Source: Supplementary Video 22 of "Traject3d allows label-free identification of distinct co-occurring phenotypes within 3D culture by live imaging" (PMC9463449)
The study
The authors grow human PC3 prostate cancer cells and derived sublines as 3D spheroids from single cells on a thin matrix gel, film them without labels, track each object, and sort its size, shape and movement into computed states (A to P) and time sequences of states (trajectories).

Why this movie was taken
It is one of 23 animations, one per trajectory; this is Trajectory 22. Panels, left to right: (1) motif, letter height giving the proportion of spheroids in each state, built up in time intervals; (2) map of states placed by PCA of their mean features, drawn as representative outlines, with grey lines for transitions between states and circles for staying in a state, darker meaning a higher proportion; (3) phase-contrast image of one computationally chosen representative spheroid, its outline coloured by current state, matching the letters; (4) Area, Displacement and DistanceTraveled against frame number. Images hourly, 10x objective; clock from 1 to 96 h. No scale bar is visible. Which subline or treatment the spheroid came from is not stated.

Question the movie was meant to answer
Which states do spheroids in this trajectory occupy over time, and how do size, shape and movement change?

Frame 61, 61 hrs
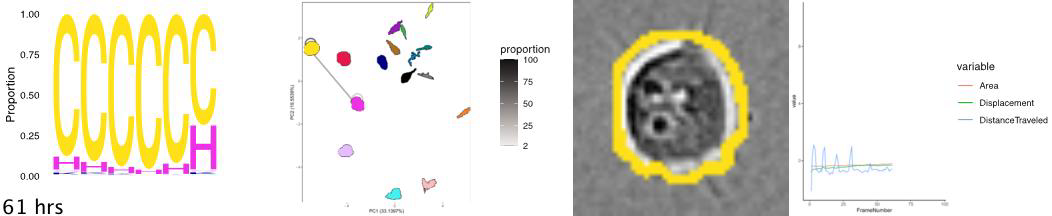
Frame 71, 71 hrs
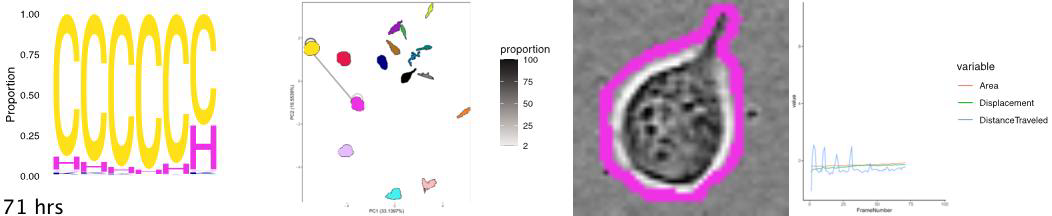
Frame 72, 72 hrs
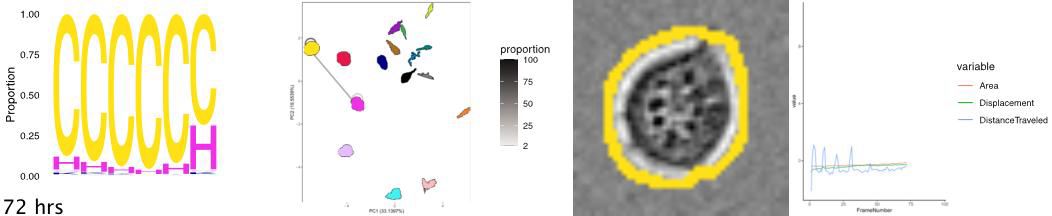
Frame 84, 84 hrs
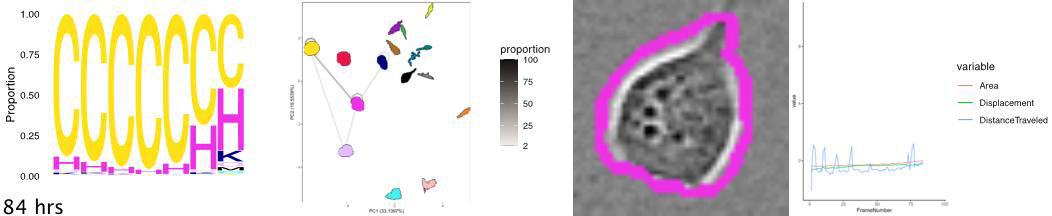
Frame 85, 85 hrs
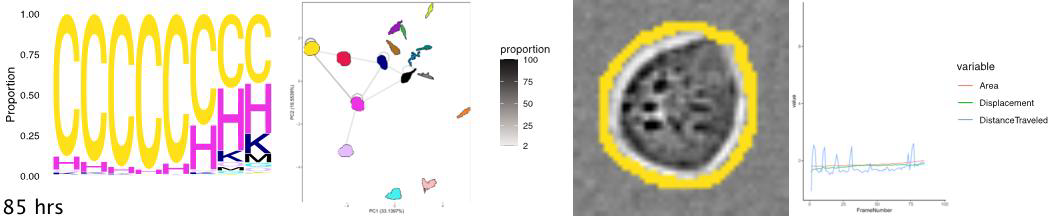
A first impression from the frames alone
Protrusion site is remembered across complete rounding and repeated retraction. Frames: a corner appears on this flank by 58-60 h and becomes a long protrusion at 63 h. The body is round at 66 h, yet protrusions return on about the same flank at 71, 84 and 96 h, and the notes add a short one at 73 h. Knowledge: in other adherent cells, retraction fibres and retained integrin contacts can carry spatial memory through mitosis. Inference: a matrix track, a residual adhesion or a cortical polarity cue survives the rounding. If 64 h was a mitosis, this is polarity memory through an incomplete division in a matrix setting.

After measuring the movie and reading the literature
Cancer cell re-protrudes where it did before rounding
In one prostate cancer body on a thin matrix gel, and one similar body in another movie, a cell that pulled in its arm and became round for about two hours without splitting grew an arm again in nearly the same direction, as cells on flat dishes are known to do.

What is missing comes first. No test here separates memory from a fixed feature of the gel: there is no label for adhesion, actin, matrix or DNA, and frames are hourly. The one mechanism test the pixels allow, a strand lasting through the round stage, was not significant (0.66 +/- 0.57 z).

What is seen is one event in this movie. The body is round until about 50 h. A corner then forms on the upper right flank, with thin strands in the gel outside it, and at 63 h becomes a protrusion at 66 degrees. Radius in that sector, relative to the median, falls from 1.46 at 63 h to 1.00 at 64 and 65 h, the early round level (0.989 +/- 0.020). It returns weakly at 66-68 h (about 3 SD) and strongly by 70 h. From 69 to 96 h, 26 of 28 frames peak at 58-72 degrees. A second, lower sector is also lost and regained. The return is approximate: the whole profile fits its earlier self best at a 12-18 degree offset.

Two corrections follow. The body is fully round at 64-65 h, not 66 h; and the later protrusions are pulses of a corner that never leaves after 69 h, not repeated acts of memory. Crop rotation is not seen.

Of five other movies, one repeats the event. In Trajectory 16 the tip lies at 194-198 degrees at 85-90 h, the body is round and undivided at 91 h, and the tip is at 198 degrees at 95 h, from one clean after-frame. Against this, the same body earlier moved its protrusion from 50 to 200 degrees without rounding, and a body in Trajectory 9 showed no clear return, though a neighbour confounds it. That is two returns in three roundings seen.

I favour respreading guided by surviving attachments or a gel track (about 50%), over fixed gel anisotropy, chance and intrinsic polarity. That the rounding is a mitosis without separation is inferred from two dark spots fading and three or more appearing later.

The paper prints this body at 12-hour steps that skip the rounding; Fig. 3 and Suppl. Figs 10 and 12C show states only. The principle is known: retraction fibres keep a memory of interphase shape and guide respreading (PMC7614879), and protrusions leave tracks in collagen (PMC4872764). What is left as new is the setting, in two bodies: a modest case of a known kind.

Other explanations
(a) Fixed outside anisotropy (gel fibre, stiffness gradient, unseen neighbour) that steers protrusion with no memory of earlier contact, about 22%. A constant angle from 54 to 96 h fits equally well. Against: no corner in 1-45 h, and the Trajectory 16 switch, though a cell may meet such a feature late. Not separable without matrix imaging.
(b) Chance, about 13%. Return within about 12 deg is about 7% if directions are uniform; a second event agrees, but both were picked after the fact and at least one other rounding did not clearly return.
(c) Intrinsic polarity (cortex, centrosome, eccentric body) kept through rounding, about 12%. For: the spots sit on the left before and after, opposite the right flank. Against: the interior pattern is scrambled at 63-66 h.
(d) Crop rotation, outline bias or splicing, about 3%. Trajectory 16 shows ghosts of neighbouring frames (91, 93 h), but these do not set the tip angle at 95 h; no such ghost is visible in the main movie at 64-66 h.

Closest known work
NEAREST: PMC7614879 (passages read): retraction fibres and integrin contacts act as a physical memory of interphase shape and guide daughters to respread into the mother footprint; Ras severs the fibres and impairs it. Same: rounding, then respreading at the old place. Differs: MCF10A mainly on flat dishes, two daughters, no long arm on gel.
PMC4872764 (passages read): HT1080 and MDA-MB-231 in collagen withdraw protrusions before division (>95%, >99%); residual actin fibres were mostly not seen; beta1-dependent protrusions leave microtracks. Same: protrusive cancer cells and tracks. Differs: the passages read do not measure re-protrusion angle. Its missing fibres favour a track over fibres here.
PMC7619237 (passages read): isomorphic division keeps interphase shape. Differs: here the bodies fully round.
PMC7521479 (abstract opening only): spindle follows the interphase axis. PMC9957731 (abstract opening only): karyokinesis without cytokinesis in giant cancer cells.
LEFT AS NEW: only the setting, two undivided PC3-family bodies on a basement-membrane gel returning to the old direction.

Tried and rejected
Crop rotation: rejected. Outline bias: the outline has its own preferred angles, so the inner body edge was used in the main movie. Repeated independent memory at 71, 73, 84 and 96 h: rejected, the corner persists from 69 h. A strand through 64-65 h: looked for, not significant; the outside map also has an unexplained fixed stripe at 245 deg. Exact return: rejected, the whole profile fits best at a 12-18 deg offset in 67-75 h. Trajectory 9 as a clean negative: rejected, merged outlines. Trajectories 20, 21, 23: no test in sampled frames.

